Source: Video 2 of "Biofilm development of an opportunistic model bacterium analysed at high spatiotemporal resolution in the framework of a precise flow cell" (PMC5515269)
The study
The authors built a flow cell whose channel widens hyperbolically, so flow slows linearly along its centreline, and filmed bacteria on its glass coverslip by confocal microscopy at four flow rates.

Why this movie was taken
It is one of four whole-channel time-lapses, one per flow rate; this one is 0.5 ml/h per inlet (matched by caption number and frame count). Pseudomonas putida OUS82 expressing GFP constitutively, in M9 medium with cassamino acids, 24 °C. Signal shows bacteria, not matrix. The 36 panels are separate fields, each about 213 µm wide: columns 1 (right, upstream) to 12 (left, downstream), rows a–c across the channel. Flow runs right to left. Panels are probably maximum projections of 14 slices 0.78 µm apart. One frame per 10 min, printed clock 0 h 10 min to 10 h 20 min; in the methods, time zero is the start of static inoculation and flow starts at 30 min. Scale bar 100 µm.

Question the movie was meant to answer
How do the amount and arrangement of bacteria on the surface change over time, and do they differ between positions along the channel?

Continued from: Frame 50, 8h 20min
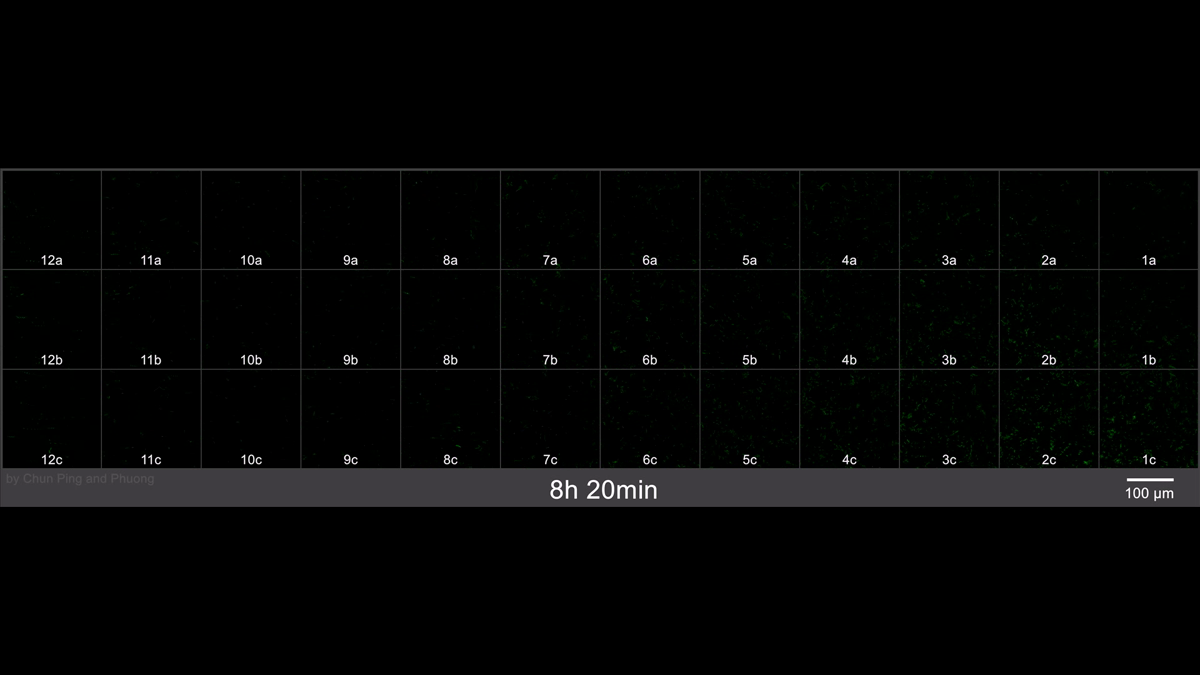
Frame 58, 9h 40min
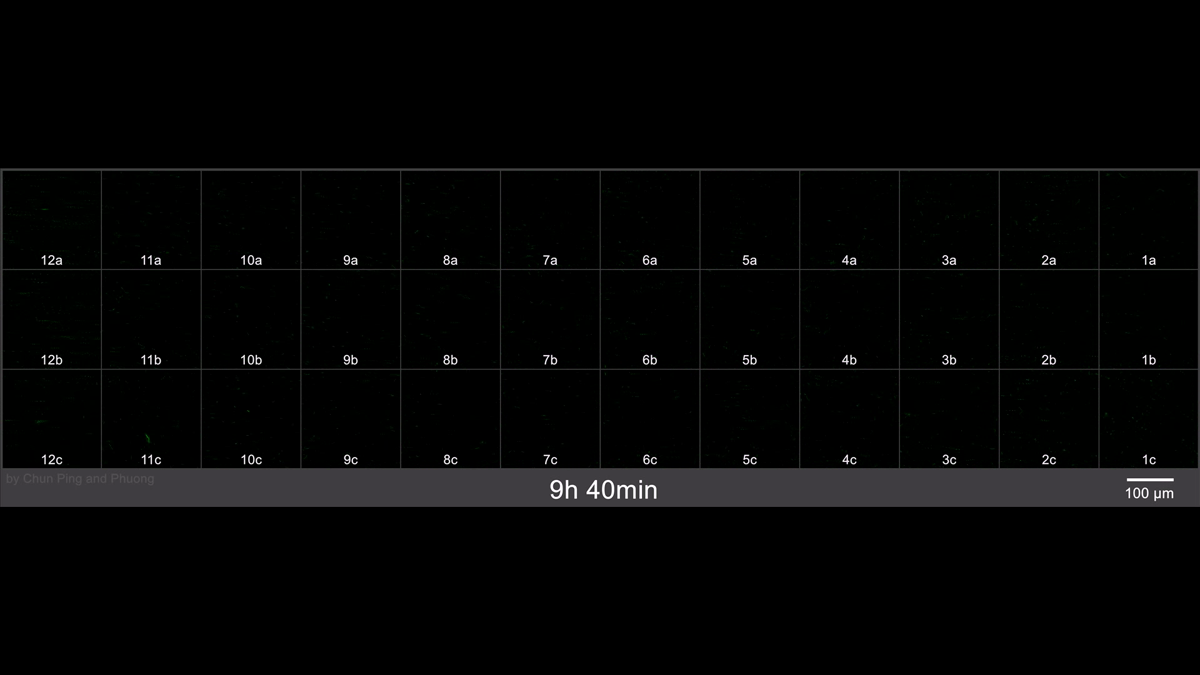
The biofilm has almost finished dispersing, and the surface layer near the inlet is now nearly as bare as the downstream end. Loss was fastest between 8 h 20 min and 8 h 30 min, when most remnants in 2b, 2c, 1b and 1c vanished. A few rods and short strands held on in 1b, 1c and 2c to about 8 h 50 min, then mostly disappeared by 9 h 10 min. These stragglers were probably the last cells still anchored, though very faint cells could be missed.

At 9 h 20 min small GFP-marked cells suddenly pepper columns 1–9, while columns 10–12 stay almost empty. By 9 h 30 min they have thinned, most strongly downstream of column 4, and by 9 h 40 min most are gone. Only about a quarter reappear at the same site after ten minutes, against more than four in five for the single rods of 7 h, so most are passing or briefly touching cells rather than settlers. The sharp edge between fields suggests a change during the scan, perhaps a burst of cells from upstream or a pause in flow. At 9 h 40 min cells again form short rows along the flow, especially in column 12, as expected if drifting cells are caught in successive slices. The bright clump in 11c is new and may be a passing aggregate.

If the biofilm's own consumption triggered release, clearance should relieve it, yet no lasting recolonisation is visible. Cells elsewhere upstream may still be depleting the medium, or too few cells may be re-attaching.

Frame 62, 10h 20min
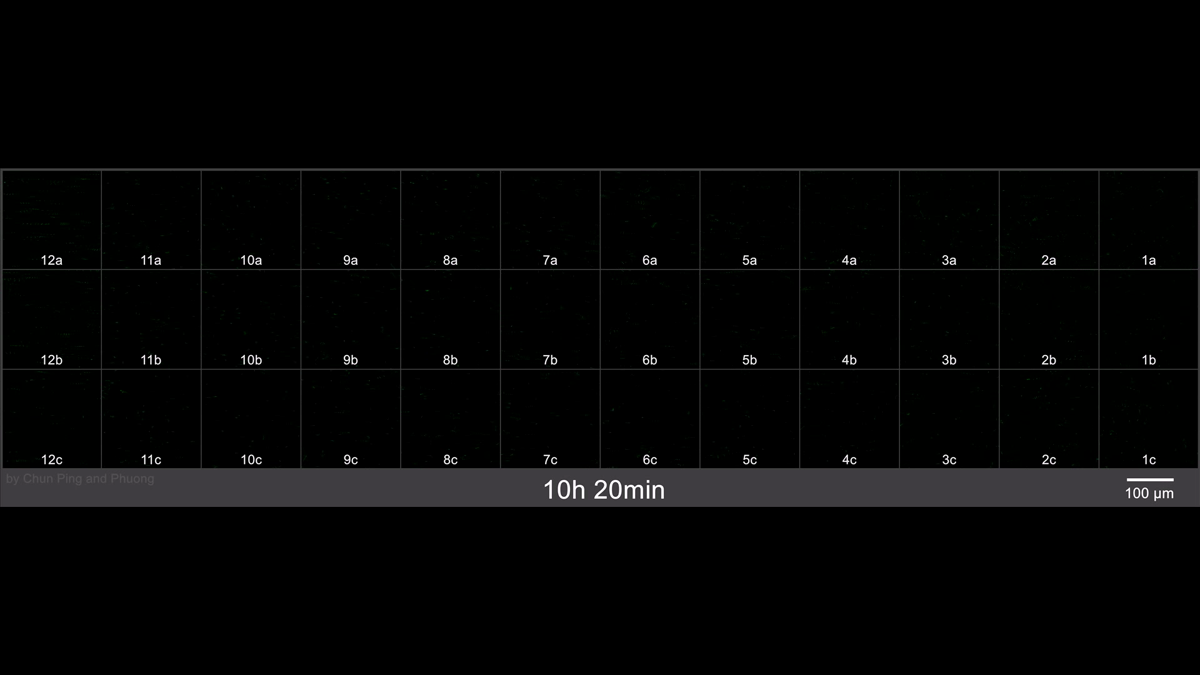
The biofilm has finished dispersing, and the surface layer stays almost bare because bacteria that reappear there do not remain. At 9 h 50 min small GFP-marked cells again pepper columns 1–7 and 8c, most densely in rows b and c near the inlet, while fields farther downstream stay nearly empty. By 10 h they have thinned in columns 4–7 and faded near the inlet, and most are gone by 10 h 10 min. Fewer than one in five is at the same site ten minutes later, so most are drifting, swimming or briefly touching cells. The repeat of such a brief burst, with an edge between neighbouring fields, fits intermittent release from upstream of column 1 or a short pause in flow, although a focus shift could contribute. The 11c clump is gone by 9 h 50 min, consistent with a passing aggregate, and rows of drifting cells are visible at 10 h 20 min.

During static inoculation many arrivals became founders, and around 7 h most single cells stayed where they settled; now almost none visibly does. Released cells may lack surface LapA or keep cyclic-di-GMP low, neither of which is imaged, or contacts may be too few.

Over the whole movie, position mattered little visibly for growth but strongly for the timing of dispersal, which began downstream and advanced toward the inlet. That favours a condition building along the channel, probably depletion, over a simple effect of local shear.

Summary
Pseudomonas putida biofilms balance arrival, division and departure. Here scattered cells seeded the glass, mostly before flow began at 30 min. Many held their places, probably through the adhesin LapA (not imaged). From about 2 h they lengthened and then broadened, and by 6 h 10 min most occupied sites carried small microcolonies about 10–15 µm across. Between 4 h 30 min and 5 h 50 min the signal doubled about every 75 min, somewhat faster afterwards, so growth in place supplied most of the biomass. From 6 h 20 min single cells appeared on the glass between intact microcolonies along the whole channel. Most kept their sites for tens of minutes, so they had re-attached, probably after leaving microcolony edges.

From about 7 h 10 min microcolonies dimmed and frayed, first downstream. This opening reached about column 7 by 7 h 20 min, columns 5–4 by 7 h 30 min and rows a and b of column 1 by 7 h 40 min. Row c near the inlet opened last, at 8 h–8 h 10 min. The settled single cells left too. Remnants were mostly gone by 9 h 10 min, and the surface was almost bare at 10 h 20 min. In other work, starvation lowers cyclic-di-GMP and LapG then releases LapA (PMC5741744); that probably happened here.

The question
The movie answers this clearly in outline and partly in quantity. Bacteria rise from sparse single cells (0 h 10 min) to separated microcolonies (5 h 10 min, 6 h 40 min), total signal peaks at about 7 h 10 min, then falls to about 2% of that by 8 h 20 min and almost none by 10 h 20 min. During growth all positions multiply at nearly the same rate; patchy seeding explains the differences in amount, with columns 1, 9, 10 and 12 all sparse. The strong positional difference is when dispersal occurs: at 7 h 20 min downstream signal is falling while column 1 still gains, and at 7 h 50 min downstream microcolonies are faded and frayed while those in 1c and 2c remain mostly compact. Detection steps, projection and slight overlap between rows prevent exact amounts, and 12c at 6 h 40 min is a duplicated field. One flow rate alone cannot separate shear from nutrient or oxygen supply. In the three companion movies at other flow rates the signal also peaks first downstream, with whole-channel peaks at about 6 h 10 min, 7 h 40 min and 8 h 40 min, so the order is repeatable and its timing differs between runs.

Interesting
Dispersal advances against the flow, with a lag toward row c. A moving depletion boundary could cause this, or a signal accumulating downstream, such as the quorum sensing that leads to collapse of P. putida IsoF microcolonies (PMC4309448). The lag lies on row c in one companion movie and on row a in another, so the lagging side is not a fixed property of the channel. I am confident of the order, but not of the cause. Oxygen sensors, a cyclic-di-GMP reporter and switching the inflow to richer or spent medium could separate these; a lapG mutant would test the release step.

Single cells settle between the microcolonies about 50 minutes before those open, equally upstream and downstream. That makes it look like a separate, earlier process, as in IsoF, where individual cells leave microcolonies and re-attach nearby (PMC4309448). I am confident that the cells are real and attached, less sure of their origin. Faster imaging, with inlet and outlet counts, would show whether they are shed.

Cells reappear in bursts at 9 h 20 min and 9 h 50 min, but most do not stay. Released cells may be temporarily unable to attach, but a passing burst, a pause in flow, few contacts or detection shifts could also explain it. Confidence is low. Collecting effluent cells and testing their attachment and surface LapA in fresh, still medium would help.

